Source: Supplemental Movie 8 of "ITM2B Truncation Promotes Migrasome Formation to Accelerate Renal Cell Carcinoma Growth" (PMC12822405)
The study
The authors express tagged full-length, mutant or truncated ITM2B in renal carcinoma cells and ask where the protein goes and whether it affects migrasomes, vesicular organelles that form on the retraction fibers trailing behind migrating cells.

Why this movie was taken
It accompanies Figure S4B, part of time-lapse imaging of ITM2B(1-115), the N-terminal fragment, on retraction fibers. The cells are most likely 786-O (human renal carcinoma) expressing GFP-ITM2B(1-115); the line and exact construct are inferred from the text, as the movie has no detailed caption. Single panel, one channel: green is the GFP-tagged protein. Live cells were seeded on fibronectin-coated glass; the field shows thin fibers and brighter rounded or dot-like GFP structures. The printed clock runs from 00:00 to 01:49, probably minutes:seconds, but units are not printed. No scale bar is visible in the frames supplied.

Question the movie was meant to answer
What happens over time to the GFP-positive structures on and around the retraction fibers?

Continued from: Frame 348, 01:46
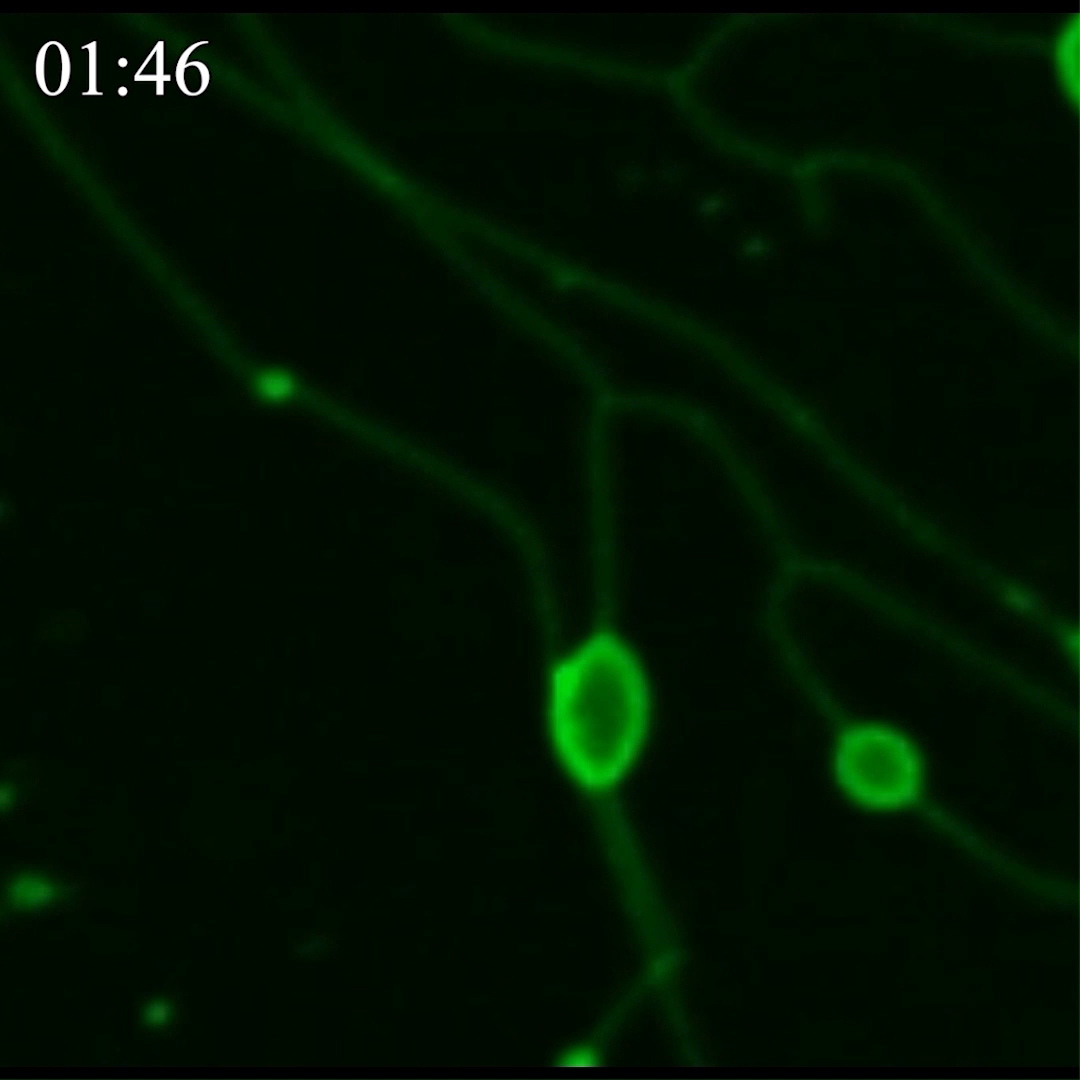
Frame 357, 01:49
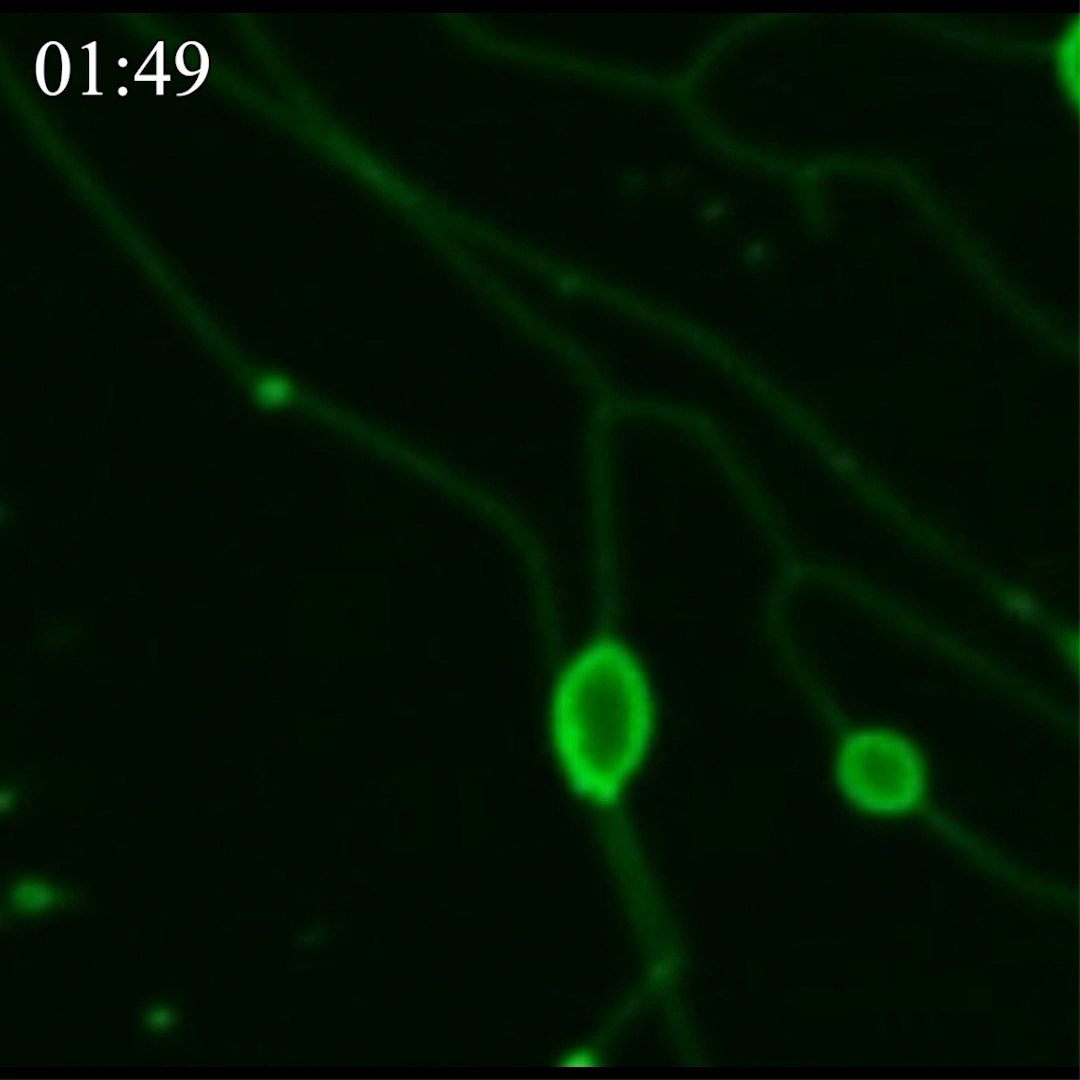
The large vesicle ends the movie still shuffling its ITM2B(1-115)-carrying bodies or curved domains. The left-shoulder corner is gone by 01:47, when the lower left rim thickens inward; the shoulder material may have slid down. After a nearly smooth rim early in 01:48, a compact knob juts from right mid-flank, then gives way by 01:49 to beaded thickenings low on the left and at the lower neck. With no resolved path between these sites, one body crossing the vesicle or several moving through focus could explain the sequence.

On the long neighbouring fiber, a faint swelling, probably the mobile one, lies farther from the fixed punctum by 01:48 and partly returns by 01:49, again fitting diffusion.

Neither vesicle visibly ruptures or detaches over the recording, but both change slowly. The smaller one is now about 14% wider across its short axis and rounder than at 00:00, with a clearer rim, and the larger one is about an eighth longer at the same width. The fibers and fixed puncta keep their widths, so a focus change is unlikely to explain this and slow swelling is probable. The structures are therefore anchored and long-lived here, yet internally dynamic and still growing. One channel without a control cannot show whether ITM2B(1-115) causes any of this.

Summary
Migrating cells leave membrane retraction fibers stuck to the fibronectin, and vesicles, probably migrasomes, swell on them. ITM2B(1-115) marks the fibers weakly and two large vesicles strongly, with rims that fit a membrane location. The fiber network stays anchored from 00:00 to 01:49 apart from shared drift. On the larger vesicle, small bright bodies or curved domains come and go: a knob by 00:08, a smooth rim by 00:11, left-flank material held from about 00:32 to 00:43, three sites at 00:59, a nearly smooth rim at 01:44 and a new knob at 01:45. They revisit sites in no fixed order, fitting diffusion with brief contacts. At 00:36–00:37 this vesicle slides abruptly toward the branch point by about an eighth of its length, then creeps roughly halfway back by 01:27. A swelling on the fiber above it is gone by 00:06 and may have merged with it, but arrival is not seen. Along the long neighbouring fiber another swelling is still until 00:15, then alternates runs and holds (held 00:30–00:42 and 01:07–01:14). Neither large vesicle detaches or ruptures, the smaller one stays knob-free, and both enlarge slowly.

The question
The movie answers partly. The two large vesicles and the brightest fiber puncta persist and stay attached for the whole recording (00:00, 00:59, 01:49), while bright material on the larger vesicle rearranges between image updates (00:20, 00:59, 01:37, 01:49). Weaker fiber swellings move, one disappears by 00:06, and one appears at 01:18 beside a bright body at the field's edge. No new large vesicle forms here, and no rupture or release is visible, though small or fast events could be missed at about one image per clock count in one focal plane. Supplemental Movie 7 is an overlapping view of the same recording (this movie matches its 00:48–02:37). There, after this movie has ended, a small swelling at a fiber junction grows into a large round vesicle within about a minute on the clock, so this network can still make vesicles of the migrasome type. This movie cannot prove that its vesicles are migrasomes, show whether the moving material is vesicles or membrane domains, or show what ITM2B(1-115) does, because it has no second marker or control. The clock units are also uncertain.

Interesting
1. The larger vesicle carries mobile bodies while its neighbour stays smooth (00:20, 00:59). They may differ in age or cargo; migrasome-like structures with many intraluminal vesicles are known (PMC10120322). The difference is clear, its cause unknown. Fast volumetric imaging with a membrane dye and a tetraspanin marker could separate internal vesicles from membrane domains.

2. The larger vesicle's slide at 00:36–00:37 is sudden, and a wisp stands out from the fiber below it in the same image. The slide is certain; a shared cause, such as a tether or adhesion giving way, is a guess. Imaging an adhesion marker, or cutting the fiber with a laser, would test it.

3. Both vesicles enlarge by 01:49: the smaller is about 14% wider across its short axis and rounder, the larger about an eighth longer without widening. Fiber and punctum widths stay constant, so focus is an unlikely cause. Swelling is probable, but z-stacks measuring volume are needed.

4. Fiber swellings differ in mobility: one wanders and pauses, another stays near one place after about 01:22, and bright puncta remain fixed. In other cells such puncta move and coalesce into swellings (PMC9950420). Adhesions may hold some. The difference is convincing, the cause a guess. Integrin co-imaging, tracking and integrin blockade would test it, and photobleaching would show whether membrane protein still exchanges past the fixed puncta.

